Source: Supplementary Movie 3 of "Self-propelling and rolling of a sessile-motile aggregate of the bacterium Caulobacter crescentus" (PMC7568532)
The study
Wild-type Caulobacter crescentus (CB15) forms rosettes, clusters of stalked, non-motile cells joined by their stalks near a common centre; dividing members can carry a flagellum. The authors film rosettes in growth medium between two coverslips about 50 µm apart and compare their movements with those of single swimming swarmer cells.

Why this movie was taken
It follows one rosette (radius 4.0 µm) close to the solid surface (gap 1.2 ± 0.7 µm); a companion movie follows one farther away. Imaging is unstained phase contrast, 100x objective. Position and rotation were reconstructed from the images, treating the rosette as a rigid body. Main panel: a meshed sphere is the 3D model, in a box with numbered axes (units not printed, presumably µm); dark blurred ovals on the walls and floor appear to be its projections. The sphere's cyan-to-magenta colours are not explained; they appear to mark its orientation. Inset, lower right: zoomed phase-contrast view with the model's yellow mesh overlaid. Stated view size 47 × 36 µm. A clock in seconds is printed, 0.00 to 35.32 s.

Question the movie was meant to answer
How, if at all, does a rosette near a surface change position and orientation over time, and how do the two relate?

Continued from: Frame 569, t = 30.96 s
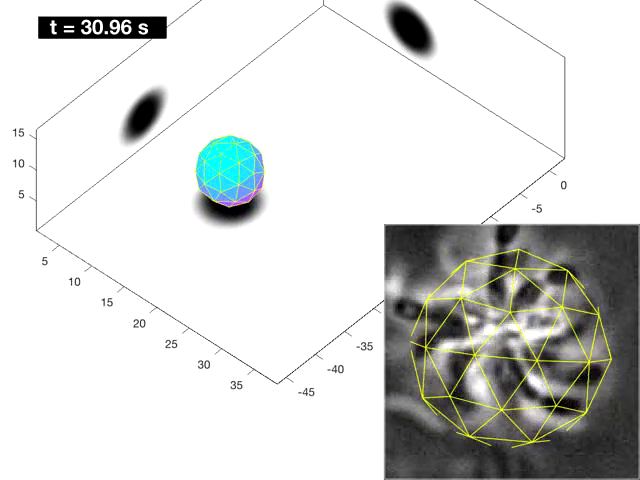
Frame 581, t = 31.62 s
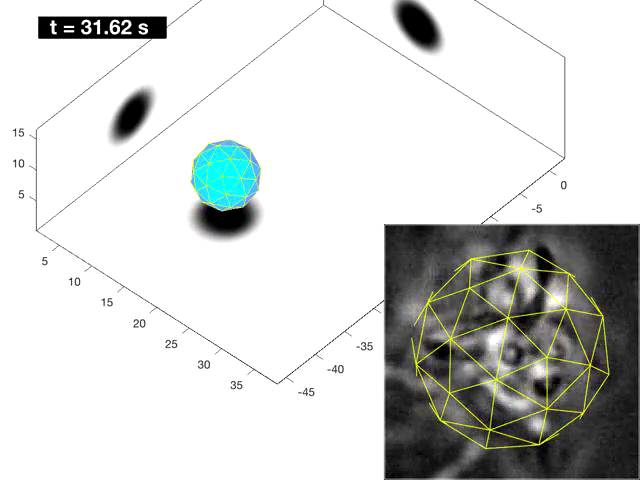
The rosette stays driven, and its thrust now acquires an outward component: the colony covers a little over 2 µm along the wall in 0.66 s, at 3-4 µm/s without a clear lull, and rises by about 1.4 µm, mostly in the second half. Thermal motion should give only about 0.3 µm of rise. The general loss of sharpness among the cell bodies fits the climb, though tilting also blurs them.

The colony spins counterclockwise by roughly 40°, followed best from a dark body at its rim, and its heading bends the same way by perhaps 30°, as body-fixed thrust predicts. It also tips by some 30-40°, roughly toward travel: long bodies shorten into compact, end-on ones and the stalk junction loses focus.

Slip-free rolling over this path would need about 30°, but the widening gap should weaken traction just as tipping continues. Flagellar torque therefore probably drives much of the tilt, which may in turn have swung thrust off the wall, as it may have near 23 s.

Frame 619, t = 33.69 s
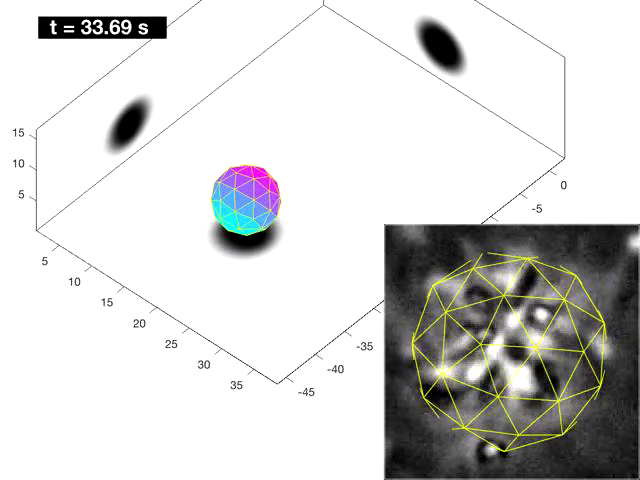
The rosette's thrust nearly cancels while its torque persists; then the drive returns along the wall and inward. Until about 32.3 s the colony shifts only a few tenths of a micrometre and stays high. Yet between 31.6 and 32.3 s the model's pole swings by about 40°, and end-on members sweep together across its face. Near 32 s the bodies also turn clockwise by some 15–20°, with a slight backward shift, as if a motor had briefly switched direction. This turning without travel is the opposite of what wall traction would give, so off-centre thrusts or motor torques probably drive it.

The rosette then covers more than 3 µm from about 32.6 s and sinks by 1–1.5 µm, faster than thermal motion should take it. Radiating bodies and the stalk junction sharpen, fitting the descent. The colony tips forward by perhaps 60°, at least as much as the roughly 45–50° of slip-free rolling; the marked pole shows only part of this because it now lies across the path, near the turning axis. Rolling may contribute as the gap closes, but the run starts far from the wall, where traction should be weak. The preceding tilt may have redirected body-fixed thrust, as suggested near 25 s, although a changed motor balance remains possible.

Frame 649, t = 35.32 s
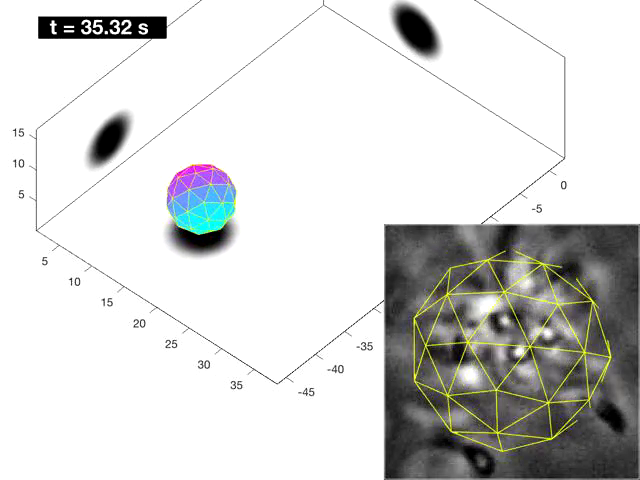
The rosette ends the movie in full drive, circling counterclockwise as it did in the earlier loop. It moves slowly at first, roughly 1-2 µm in 0.75 s, while its heading swings strongly counterclockwise. It then covers nearly 5 µm in 0.9 s, among its fastest runs. A free neighbour slips past the moving colony, so this is propulsion rather than drift.

From about 34.8 s a body beyond the rim swings counterclockwise by perhaps 30°, but the colony as a whole spins little, so tilt probably accounts for part of that swing. The main rotation is now forward tipping: the wall-facing side sweeps backward relative to travel, by roughly 65-70° from 34.3 s, close to what slip-free rolling would need. The marked pole shows less because it lies near the turning axis. The colony first sinks by perhaps 0.9 µm, then regains most of that height as long radiating bodies give way to blurred, end-on ones.

Speed and tipping both persist through this rise, so wall traction alone is unlikely to be the main drive. Across the movie, changing flagellar thrust and torque drive the colony, and forward tipping along the path accompanies most of its travel, as rolling with slip would.

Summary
The rosette is a sessile colony that moves as one body. Stalks joined near its centre probably pass force from flagellated, dividing members to all the cells; the flagella are too thin to see. Over 35.32 s the colony travels some 85–90 µm along a looping path, ending roughly 22 µm from its start, far beyond thermal motion.

Its drive is intermittent and sometimes flips. Near 2, 6.7, 24 and 32 s, and more weakly near 15, 20.5 and 21.5 s, the colony stalls or backs up while its spin briefly turns clockwise; travel and counterclockwise spin then return. Between 8.62 and 13.08 s it makes a full counterclockwise loop. Nearly all of this travel comes with forward tipping along the path, from the first seconds on, at roughly 60% of the slip-free rolling rate on average. It climbs about 2.5 µm between 22.68 and 24.1 s, dives again by 25.74 s, climbs by 31.62 s and later sinks.

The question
The movie answers largely. A rosette near a surface travels, spins and tilts actively, and its orientation changes are linked to its path. Whenever it moves faster than 2 µm/s, its tipping has a forward component more than nine times in ten, as for a ball rolling on the wall with slip. In the companion movie, a rosette about 20 µm from the wall travels and turns at least as fast, but its tipping bears no relation to its travel. This supports the wall as the source of the rolling, with one rosette at each distance.

The link is loose, however. Heading turns against spin near 19 s, the colony tips about 40° almost without travel near 32 s, and its fast run near 30.5 s has little forward tipping. It also tips at the slip-free rate during runs that begin 2–3 µm off the wall, where traction should be weak. Whether contact by projecting members or flagella, the fluid film, or off-centre thrust couples the two stays open. Tilt comes from a rigid-body reconstruction.

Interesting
1. Travel and spin reverse together several times, usually for less than a second. A motor that switches direction would do this, and CB15 swarmers do alternate forward and backward swimming by such switching (PMC4302598); a shifting balance among several motors could imitate it. The reversals are clear; the cause is uncertain. Fluorescently labelled flagella, or rosettes of mutants that cannot switch motor direction, would separate these.

2. Apart from those brief flips, spin stays counterclockwise, about 85% of the time, even after the colony tips over. A fixed thrust pattern in the body should reverse its apparent spin when overturned, so wall interaction with handed flagellar rotation might set the sense. The distant rosette in the companion movie shows no such counterclockwise bias, which fits, but two rosettes cannot establish a rule. Many rosettes near the upper and lower coverslips, and far from both, would test it.

3. The rosette nears the wall and leaves again without visibly sticking. Its holdfasts are probably buried at the centre, which could let the colony explore or disperse. This is speculative, since contact itself is not resolved. Labelling holdfast with lectin and comparing adhesion of rosettes and single swarmers would test it.

